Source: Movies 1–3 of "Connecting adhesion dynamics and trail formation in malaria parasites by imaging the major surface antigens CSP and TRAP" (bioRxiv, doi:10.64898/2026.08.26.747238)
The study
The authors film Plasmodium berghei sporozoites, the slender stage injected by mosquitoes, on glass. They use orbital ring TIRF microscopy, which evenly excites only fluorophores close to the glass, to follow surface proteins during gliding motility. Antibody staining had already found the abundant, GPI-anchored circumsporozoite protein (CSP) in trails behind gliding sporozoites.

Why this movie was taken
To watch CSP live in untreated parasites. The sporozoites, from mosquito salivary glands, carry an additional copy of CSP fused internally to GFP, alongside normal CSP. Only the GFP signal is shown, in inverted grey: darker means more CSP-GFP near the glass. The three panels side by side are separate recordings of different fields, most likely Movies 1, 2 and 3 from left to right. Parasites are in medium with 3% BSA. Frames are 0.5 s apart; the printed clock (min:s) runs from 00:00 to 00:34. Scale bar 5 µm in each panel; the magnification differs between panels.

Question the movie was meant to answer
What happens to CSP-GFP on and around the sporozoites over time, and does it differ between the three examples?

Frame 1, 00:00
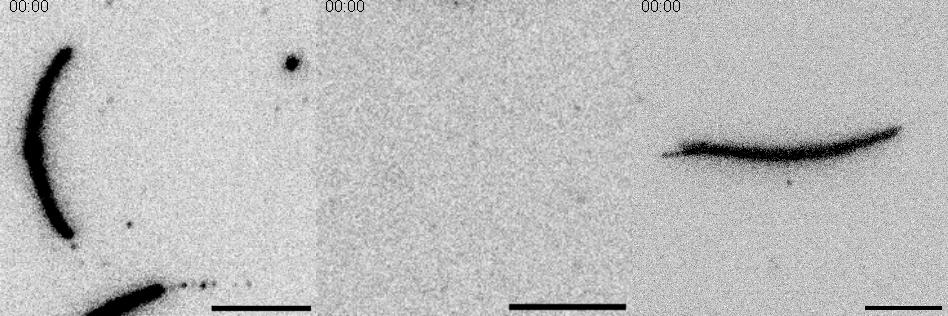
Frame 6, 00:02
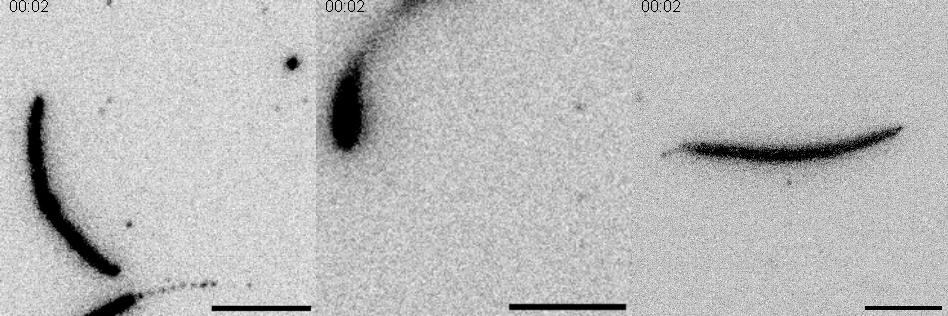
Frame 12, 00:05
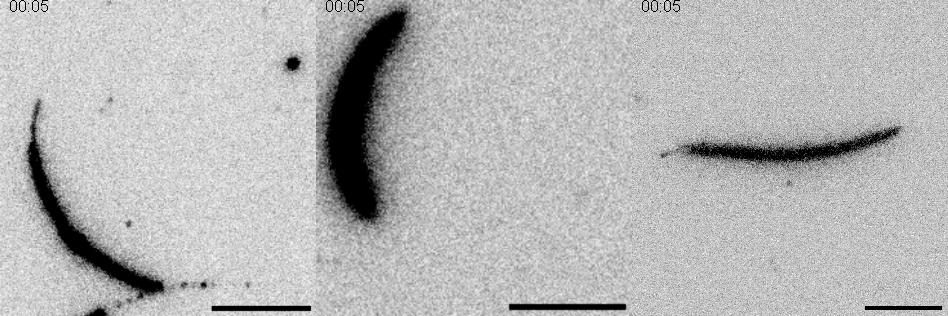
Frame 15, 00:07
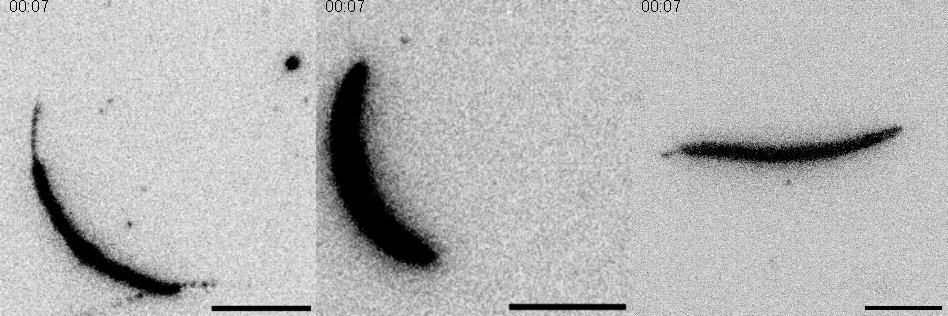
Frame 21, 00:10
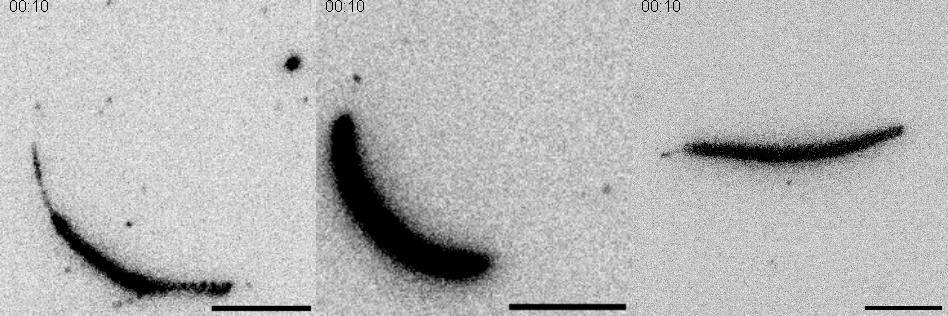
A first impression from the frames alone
After reversal, the new rear strand anchors where that same tip had rested earlier. Seen: for about the first 10 s this tip stays at one place on the glass. It then advances roughly 1.5-2 µm and comes back. From about frame 44 it catches, and the fixed end of the new CSP-GFP strand lies, within my reading precision (a few tenths of a µm), where the tip first rested. It stays there to frame 70. The notes report a strand at either end but not this match. Inference: the glass may keep a sticky site made during the first rest (shed adhesin or CSP-bearing membrane, or a thin link never seen), and the returning tip re-engages it. The cell would then shuttle between two fixed anchors about one cell length apart. This would add to patch gliding, which is known as movement back and forth over one adhesion site. With one cell, coincidence remains possible.

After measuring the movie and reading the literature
Gliding parasite returns to the same anchor point
In one malaria parasite filmed shuttling once out and back on glass, the membrane strand at one end is fixed within about 0.1 µm of where that tip sat before the trip, probably because the anchor was already there and the cell slid over it and back.

This rests on one excursion of one cell, and two decisive tests cannot be run: seeing whether the link breaks under the bright body, and repeating it in other reversing cells. Five other files and the two other fields in this one were sampled and show no comparable reversal.

The first reader noticed that the strand at the right end of the shuttling sporozoite, seen after the reversal, is fixed where that tip had rested at the start. The pixels agree. After correcting under 1 px of drift, the resting tip ends at x = 268.7 ± 0.2 px and the later strand at 268.4 ± 0.4, then 269.6 ± 0.2, an offset of at most about 60 nm. The last value lies outside the fit error, so the match is good to about 0.1 µm, not exact. Between these times the tip had advanced about 1.7 µm.

The reading of a new strand caught by an old sticky spot is less secure. Before the trip the tip was already thin in 18 of 20 frames (median sigma 2.6 px; later strand about 2.0; advanced tip 3.7-3.9 at matched distances). Its end stayed still while the body edge beside it shifted. So a short tether was probably there from the start. While the body covered the site, a small excess stayed fixed to the glass in 19 of 19 frames and weakened when aligned to the moving tip. On return the tip passed without slowing. The left anchor of the same cell is visibly overrun with its strand still present.

Points against: the under-body excess is not the strongest position in three of five epochs, a deposit would also produce it, and a tip lifted off the glass could look blunt through defocus. I put a lasting attachment at 0.6, release and re-engagement at 0.28, coincidence at 0.08. What holds the anchor and why the cell reversed were not tested.

The source paper already describes this cell as a patch glider with stable tethers at both ends that stretch and shrink, marking the right anchor only after reversal. Its Fig. 4 shows TRAP sites fixed on the glass as other cells glide over them. PMC12583564 reports patch gliders moving back and forth over one fixed site. What remains new is small: the right anchor's position matches the tip's earlier one, with signs that it lasted. The panel's clock conflicts with Fig. 2C (about 1 s per frame), so speeds may be off twofold; positions are unaffected.

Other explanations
1. Release and re-engagement of a residue left on the glass (the reader's preferred reading). About 0.28, 1 of 1 excursion. For: it predicts the position match and the fixed under-body signal equally well; trail deposits in this paper stay fixed. Against: no release is seen, no catch or slowing is seen, and a thin protrusion was already there. Test needed: a view under the body; cannot be run.

2. Coincidence of a new attachment with the old tip position. About 0.08. A random site within ±1 px would occur in about 8% of a 26 px excursion, or 4% of the 54 px full travel (inference). It does not explain the earlier protrusion or the fixed signal.

3. Artefact. About 0.04. Drift is under 1 px and corrected, no consecutive frames are identical and about 1% of pixels are clipped. A kinked reference line was replaced and the peak remained.

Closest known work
Nearest: the source preprint 10.64898/2026.08.26.747238 (opened). Same cell, stable tethers at both ends. Left as new: that the right anchor sits where the tip was before the trip, and signs that it lasted through the trip.

PMC12583564 (opened): by interference imaging, patch gliders move repeatedly back and forth over one small adhesion site and do not form a second. Same: fixed site overrun both ways. Differs: one site, no membrane strand; here two tether anchors about 15.6 µm apart (distance computed from the positions).

PMC11631758 (opened): theory of back-and-forth gliding over a stationary adhesive patch; no tethers.

PMC12884444 (opened): rear adhesions resist motion.

PMC3406075 (opened): only a reference-list passage returned; not used.

Münter et al. 2009 was seen only as cited; not opened.

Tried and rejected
The first script failed on a missing module and the first crops cut off the tip. The first under-body test used a line with a kink at x = 268, which could make a false peak; a check failed numerically; a smooth ridge was used in checks. A check's z values (4-7.6) treat frames as independent and are replaced by the block bootstrap of a check. Threshold edges on the resting tip differ by about 5 px because of its halo, so the erf fit was preferred. The width at x = 267 in frames 22-43 is not a fair control, because the body then covers that column; the matched-distance comparison is used instead. A catch (slowing on return) was looked for and not found.

